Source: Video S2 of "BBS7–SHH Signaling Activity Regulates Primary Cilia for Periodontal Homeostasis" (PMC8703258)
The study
The authors compare human periodontal ligament (PDL, the tissue holding tooth to bone) from teeth with and without biting contact, and test in cultured cells what the gene BBS7, which encodes a component of the cilium-related BBSome complex, does.

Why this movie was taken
It is one of three scratch-wound movies (control, BBS7 shRNA, and the ROCK inhibitor Y-27632); this one should be the BBS7 shRNA group. Primary human PDL cells carrying lentiviral shRNA express TurboGFP (green), which marks the transduced cells. A confluent layer was scratched with a 200 µL pipette tip and imaged by confocal microscopy at 37°C, 5% CO2. Single panel. The paper states 15 min intervals; the printed clock runs from 0 to 2 days 0 h 11 min 24 s. Scale bar 500 µm.

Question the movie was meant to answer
How do these cells move and how does the scratched gap change over about two days?

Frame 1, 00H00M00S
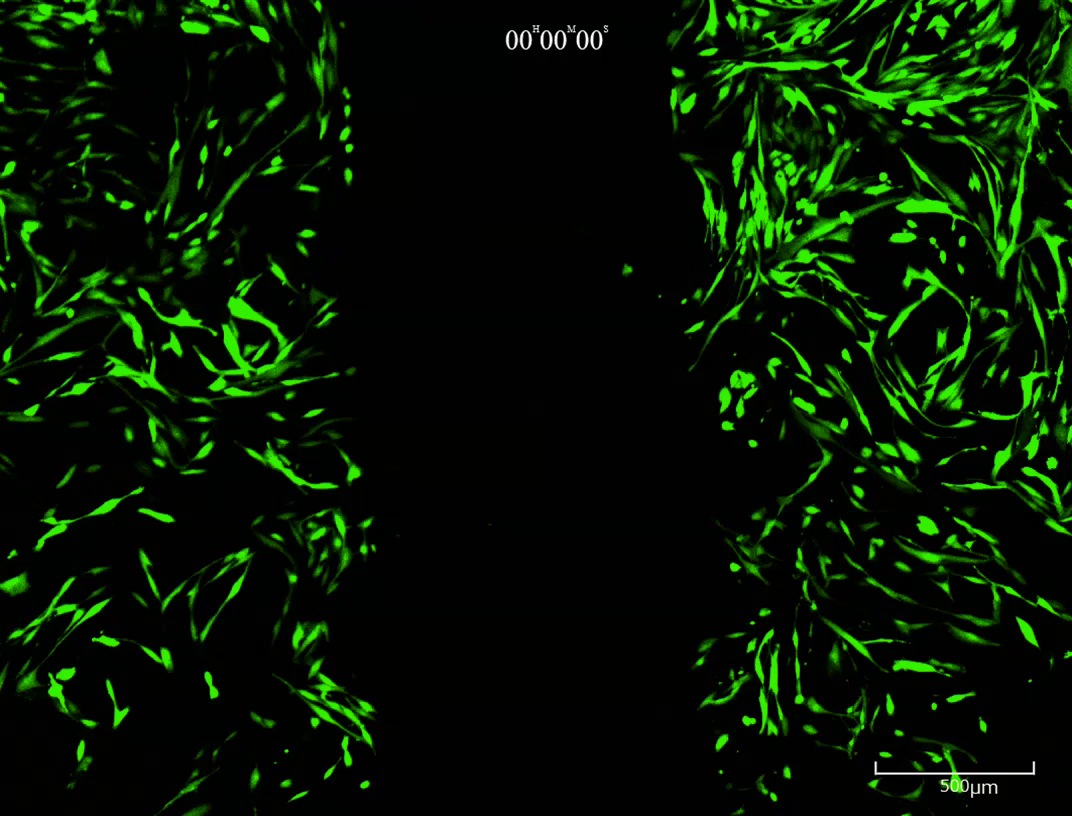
These are human periodontal ligament cells, the fibroblast-like cells that build and remodel the collagen fibres anchoring tooth to bone. TurboGFP reports lentiviral transduction, presumably with BBS7 shRNA, but not how far BBS7 has been lost in any one cell. BBS7 belongs to the BBSome, which moves membrane proteins in and out of the primary cilium. In other fibroblasts, ciliary signalling helps cells orient during migration, while Rac- and Cdc42-driven actin assembly pushes the front forward and Rho/ROCK-driven myosin contraction retracts the rear. The scratch gives the cells free space on one side, so the movie tests whether they can polarise, crawl and fill it.

At time zero the layer has just been wounded, leaving a gap about 1 mm wide with essentially no labelled cells. Most cells are spindle-shaped and lie in locally aligned streams and swirls, the usual order of crowded fibroblasts. Cells along the margins point in mixed directions, many parallel to the edge, so no common orientation toward the gap is evident yet. Some are compact or rounded, perhaps from damage by the tip. The layer was confluent, so dark patches between labelled cells probably hold untransduced or dim cells, and GFP will reveal only part of the migrating population.

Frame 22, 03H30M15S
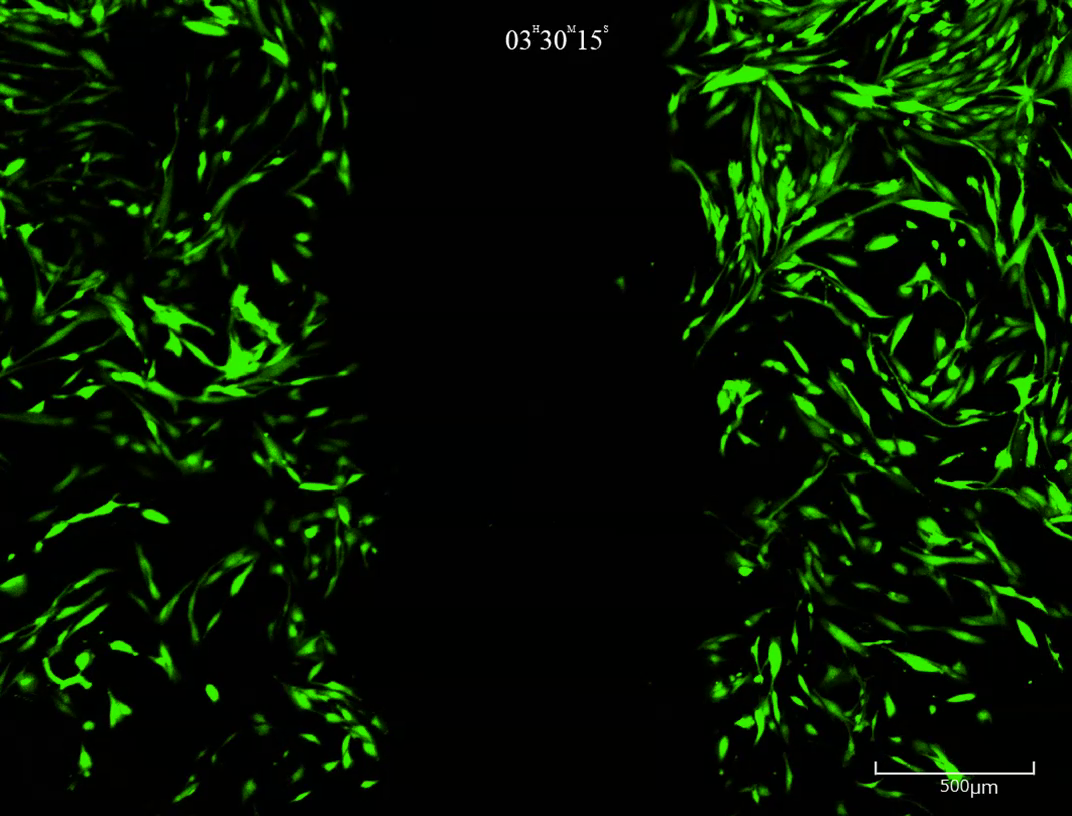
The cells are remodelling their shape and attachments but have hardly begun to cross the wound. After 3.5 hours the labelled margins have shifted by no more than a few tens of micrometres, and the gap is still about 1 mm wide. Inside the layer, many long, thin cells have gradually become shorter and thicker, and the swirl back from the edge has loosened as its curved cells drew in their processes. This probably reflects adhesion release and myosin-driven retraction, perhaps prompted by lost tension after the scratch or by transfer to the microscope.

Some compact cells at the margin do the opposite: a rounded cluster sends out short protrusions, and several rounded edge cells become elongated, so at least some were stressed rather than dying. Their protrusions do not yet share a direction toward the gap. Other fibroblast wounds also show a lag of hours before directed crawling, so this delay alone cannot be credited to BBS7 loss, and unlabelled cells could be further ahead.

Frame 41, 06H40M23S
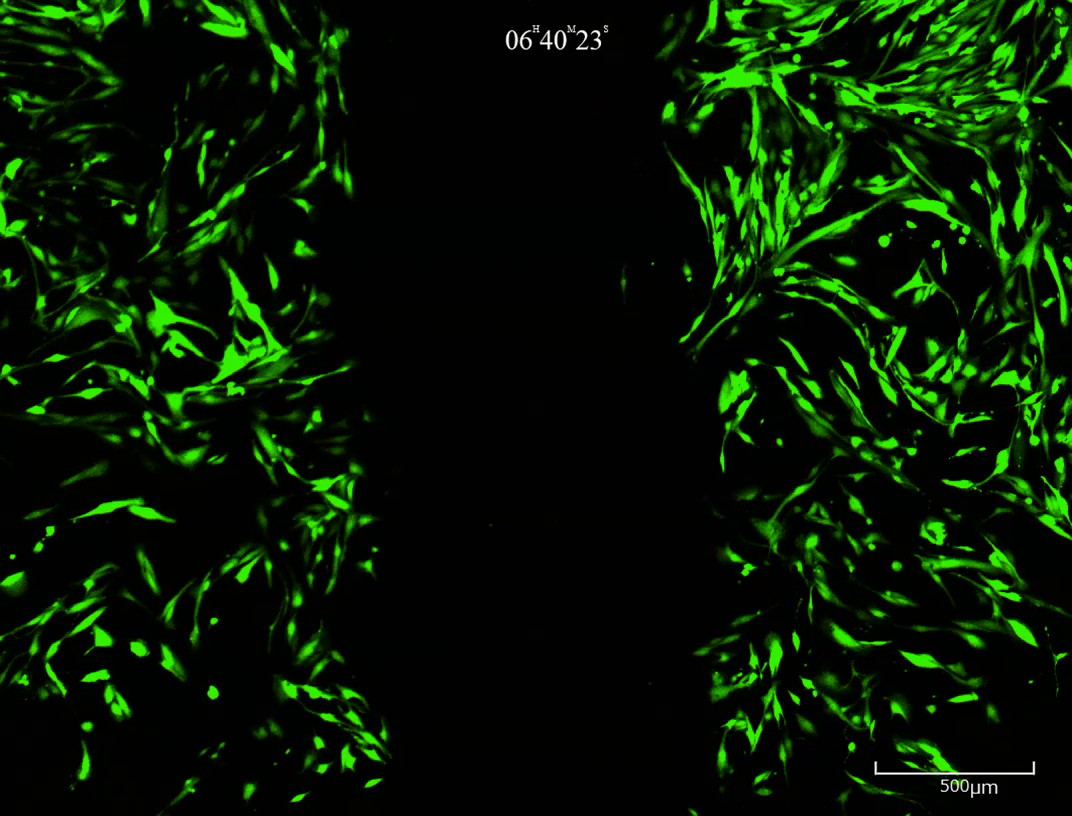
The cells are regaining their spindle shape while the wound stays open. The earlier retraction has partly reversed: several shortened cells stretch out again, and the compact groups back from one margin become angular, with long tapering processes. This probably means new adhesions are holding, so actin can extend the cell ends and myosin can tension the body between them.

At the margins, the re-extended processes mostly run along the edge or obliquely to it. The rounded cluster lengthens its process nearly parallel to the wound, and only a few cells point into the gap. The labelled fronts barely advance, leaving about 1 mm open. The cells can therefore spread and polarise in shape, but most have not turned toward free space. Weakened ciliary guidance from BBS7 loss could contribute, as could neighbours holding the cells in their streams; only the control can separate these.

A few cells inside the swirl are round, but none visibly divides.

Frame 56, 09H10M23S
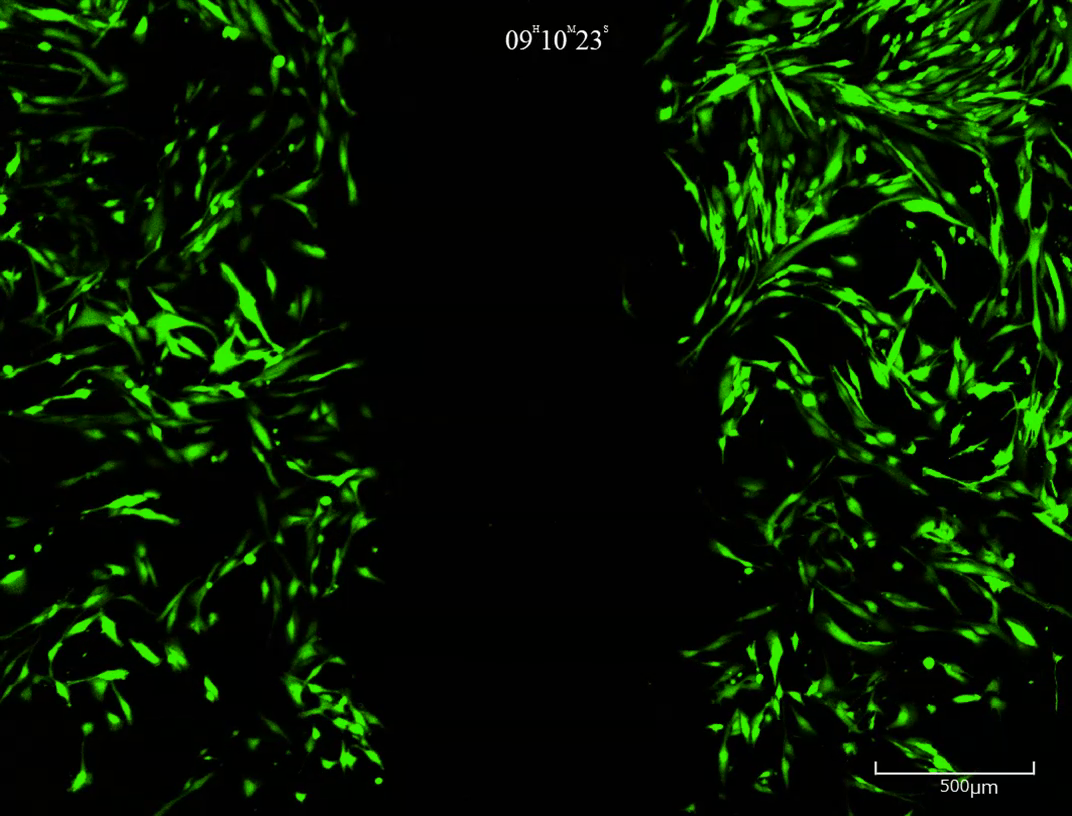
The cells keep reshaping and locally rearranging, but few turn this into movement across the wound, which is still about 1 mm wide. Along one margin, the former rounded cluster draws its long edge-parallel process back toward the bodies instead of using it to lead. The new adhesions at its tip probably failed to hold against myosin tension. A few margin cells elsewhere now aim processes into the gap, advancing by tens of micrometres. A lone dim cell ahead of the margin elongates along the wound, so free space alone has not turned it toward the opposite side.

Behind this margin, the streams keep their alignment while cells in the lower swirl become stubbier and crowd into a denser knot. Neighbour contacts probably still dominate their orientation.

One round cell inside the swirl elongates after about 8 hours and becomes lobed, then is gone from its place within a single interval, between about 9 h and 9 h 10 min. So abrupt a loss fits a weakly held, lobed cell letting go of the dish. It may have rounded up to divide, but no pair of spread daughters is left behind, so division is not supported for this cell.

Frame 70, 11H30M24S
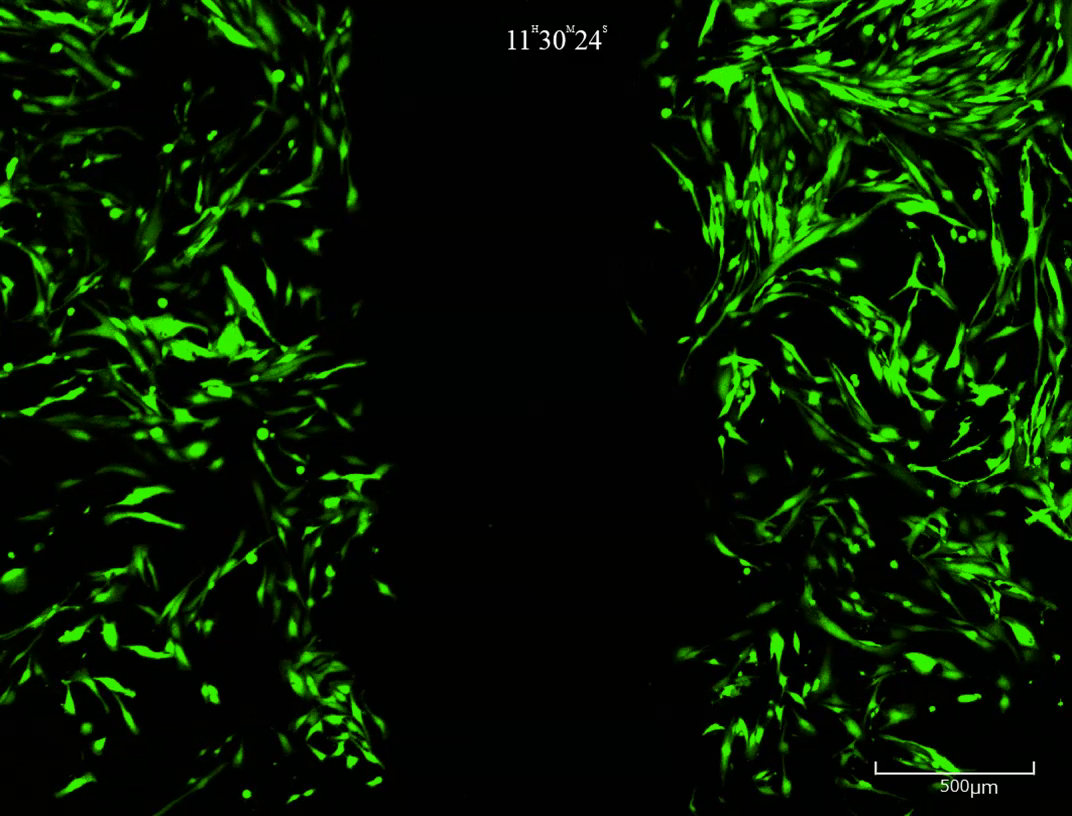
The cells remain motile but spend most of that activity on changing shape and position within the layer, so the wound is still about 1 mm open. Along the margin opposite the swirl, a few cells edge outward by up to about 50 µm. On the swirl side, one spindle cell lengthens obliquely into the gap and a small compact cell moves ahead of its neighbours, while the converging stream behind them barely advances its tip. The lone dim cell drifts mostly along the wound. Protrusion therefore works, but persistent travel toward free space is rare, fitting weak directional guidance or strong neighbour attachment; BBS7 loss is only one possible cause.

The layer is also proliferating. Just behind the margin opposite the swirl, a thick spindle rounds into a sphere by about 9.5 hours, pinches into two equal lobes at about 11 h, and its halves now flatten side by side. That sequence, about 1.5 hours from rounding to cleavage, is mitosis and cytokinesis.

Inside the swirl, a broad cell thins into a branched form and extends a long process toward the knot, probably as actin-driven extension and tension narrow its body. Several small round bodies gather at the far side of the opening without spreading, and may be poorly attached or detached cells.

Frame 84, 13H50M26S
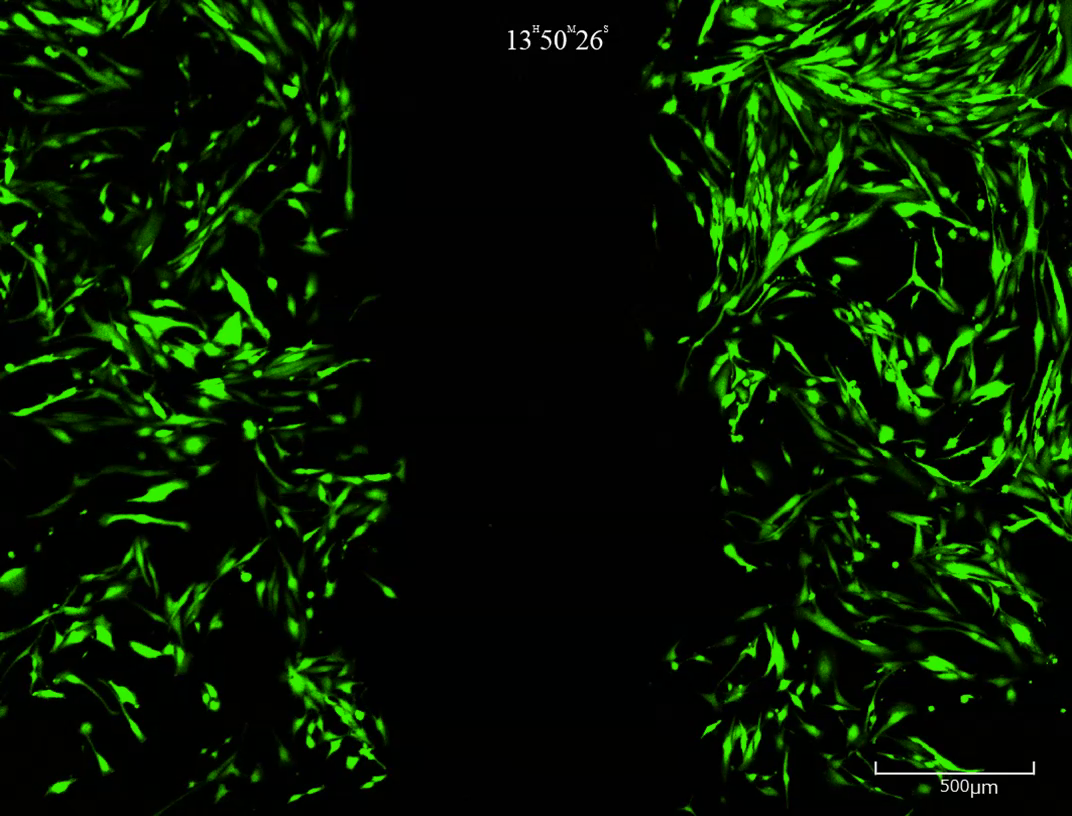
The cells at a few points are beginning to polarise toward the free space, but their steps are short and not coordinated, so the labelled fronts remain about 0.95–1 mm apart. Where the dense stream meets the wound, a broad cell gradually stretches toward the gap. Near the lower end of the same margin, a few cells push out by about 50 µm; opposite, a small group gains about 40 µm and one cell extends a fine oblique process. Actin-driven protrusion and new adhesion probably support these moves.

Not every gain persists: the lone dim cell shortens and drifts along the wound and slightly back toward its own margin, while the small compact pioneer elongates parallel to the edge. The lone cell's return despite open space ahead suggests unstable polarity, since neighbour attachment seems a poor explanation there, though a contact with an unlabelled cell could be hidden.

Behind the group opposite the swirl, the two daughters of the recent division stretch into separate spindles, and a second sphere a little farther back pinches in two at about 12.5 hours and elongates as well. Rounding here is thus often a step in the cell cycle, not a loss of grip.

Inside the swirl, the branched cell thins into three slender arms, as though anchored at its tips and under tension, and hardly travels.

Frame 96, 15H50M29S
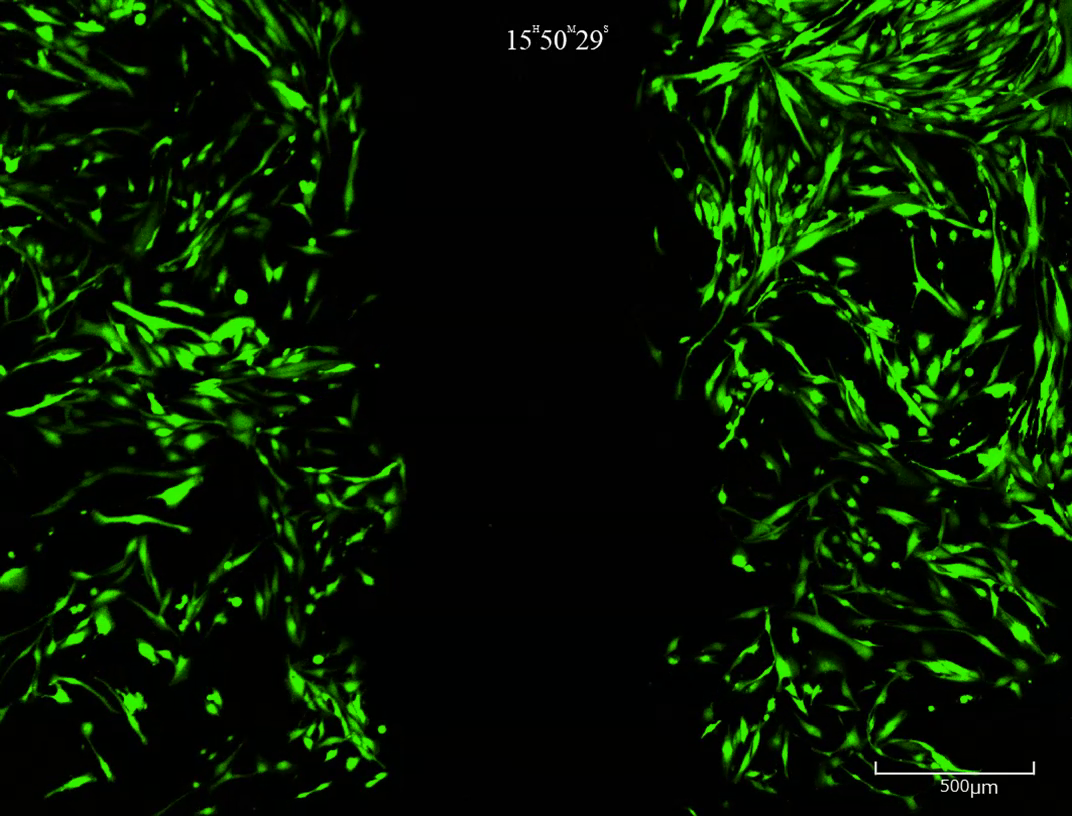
The cells are losing outward protrusions about as often as they gain them, so the wound stays about 0.9–1 mm wide. On the margin opposite the swirl, the fine oblique process withdraws, and a tapered cell near the front shortens and pulls back by roughly 50 µm. Across the gap, two elongated edge cells become rounded. Their contacts with the substrate probably fail before the cell bodies can move forward, although rounding before division remains possible for some.

Inside the swirl, the branched cell keeps its three arms until about 14.5 hours, then loses one within about 20 minutes while the other two hold. Such sudden loss fits adhesion release followed by recoil and myosin contraction, supporting the earlier idea of anchored, tensed arms.

The nearby compact group lengthens into a narrow file, linking the converging stream to the knot. These cells can still elongate and align, but along their neighbours rather than into the wound; whether BBS7 loss causes this bias needs the control.

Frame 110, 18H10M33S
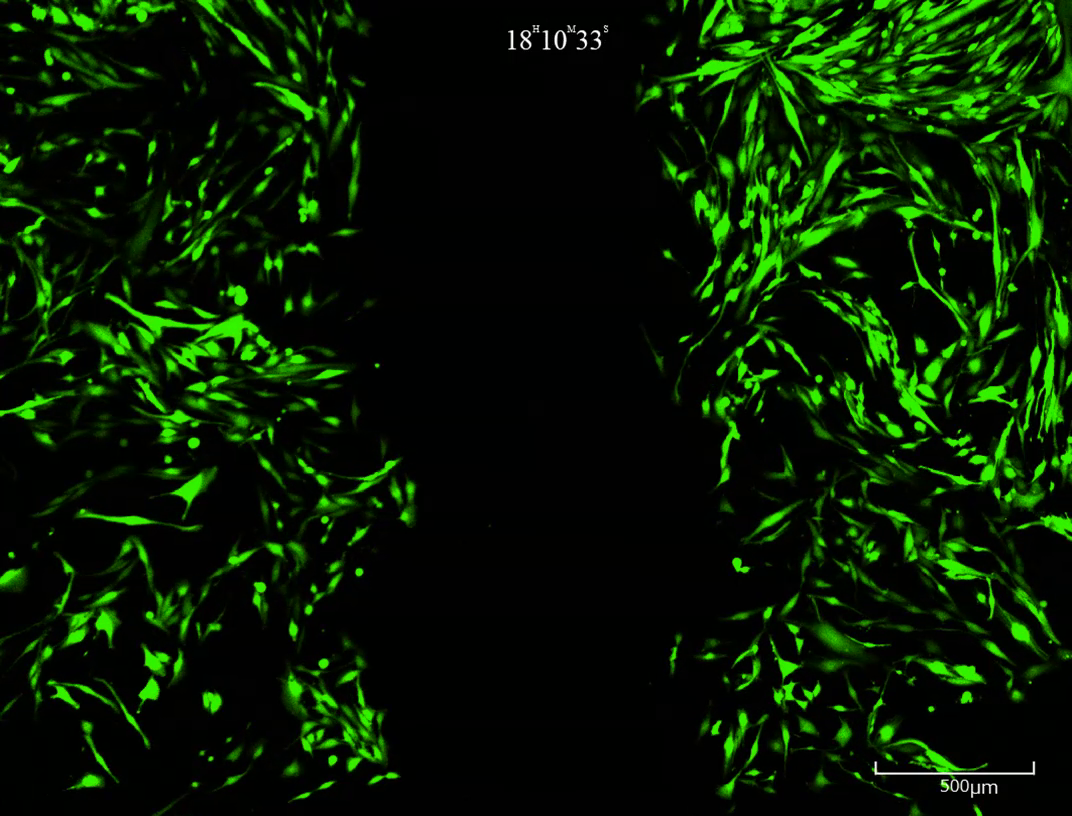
The cells are re-extending and aligning along the wound and along one another, so the gap stays about 0.9–1 mm wide. On the swirl side, compact, beaded cells at the margin gradually merge in outline into a smooth, slender strand parallel to the edge. A rounded outlying cell farther along also elongates this way, so rounding can be reversible and need not lead to division. Adhesions probably hold again, but actin-driven extension is not steered into free space.

The opposite margin does make a local gain: a few cells move about 30–40 µm ahead of their neighbours, without the rest of the front following.

Inside the swirl, the branched cell's remaining bend smooths into a shallow arc, probably as tension acts between its two holding ends. The nearby file tightens into parallel spindles, and some stubby cells in the knot lengthen again. Neighbour alignment thus still seems to outweigh the wound cue, but whether BBS7 loss weakens that cue needs the control.

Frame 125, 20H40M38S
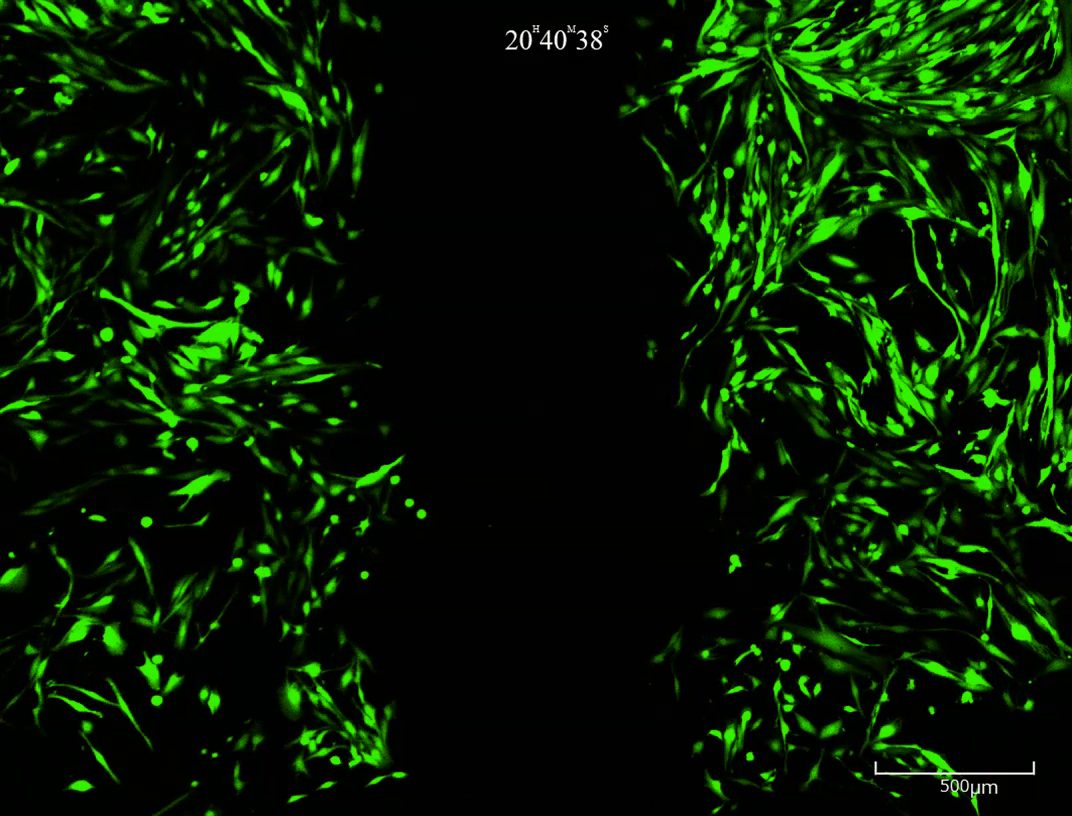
Several of the cells nearest the wound are rounding up, most probably to divide, so advance pauses at those points and the gap stays about 0.9 mm wide. On the swirl side, the lone dim cell ahead of the margin becomes a sphere by about 19 h, turns two-lobed by about 20 h, and is now two small bodies side by side, as expected from cytokinesis. On the margin opposite, the leading cells shorten and by about 20 h 20 min two stand as separate spheres, with a third rounding just behind them. A long bipolar cell back from that margin also contracts into a sphere. These have not yet split, so loss of adhesion remains possible, but their smooth outlines and intact size fit mitotic rounding, in which a cell dismantles most of its adhesions and stops crawling.

Other cells stretch. Within the swirl, small round bodies beside the branched cell form a thin, beaded strand after about 19.5 hours, so at least some were probably viable and re-attaching. A small neighbour that had looked like the branched cell's side spur separates as its own spindle, leaving a smooth arc. Several swirl-side margin cells extend obliquely into the gap, but only by tens of micrometres.

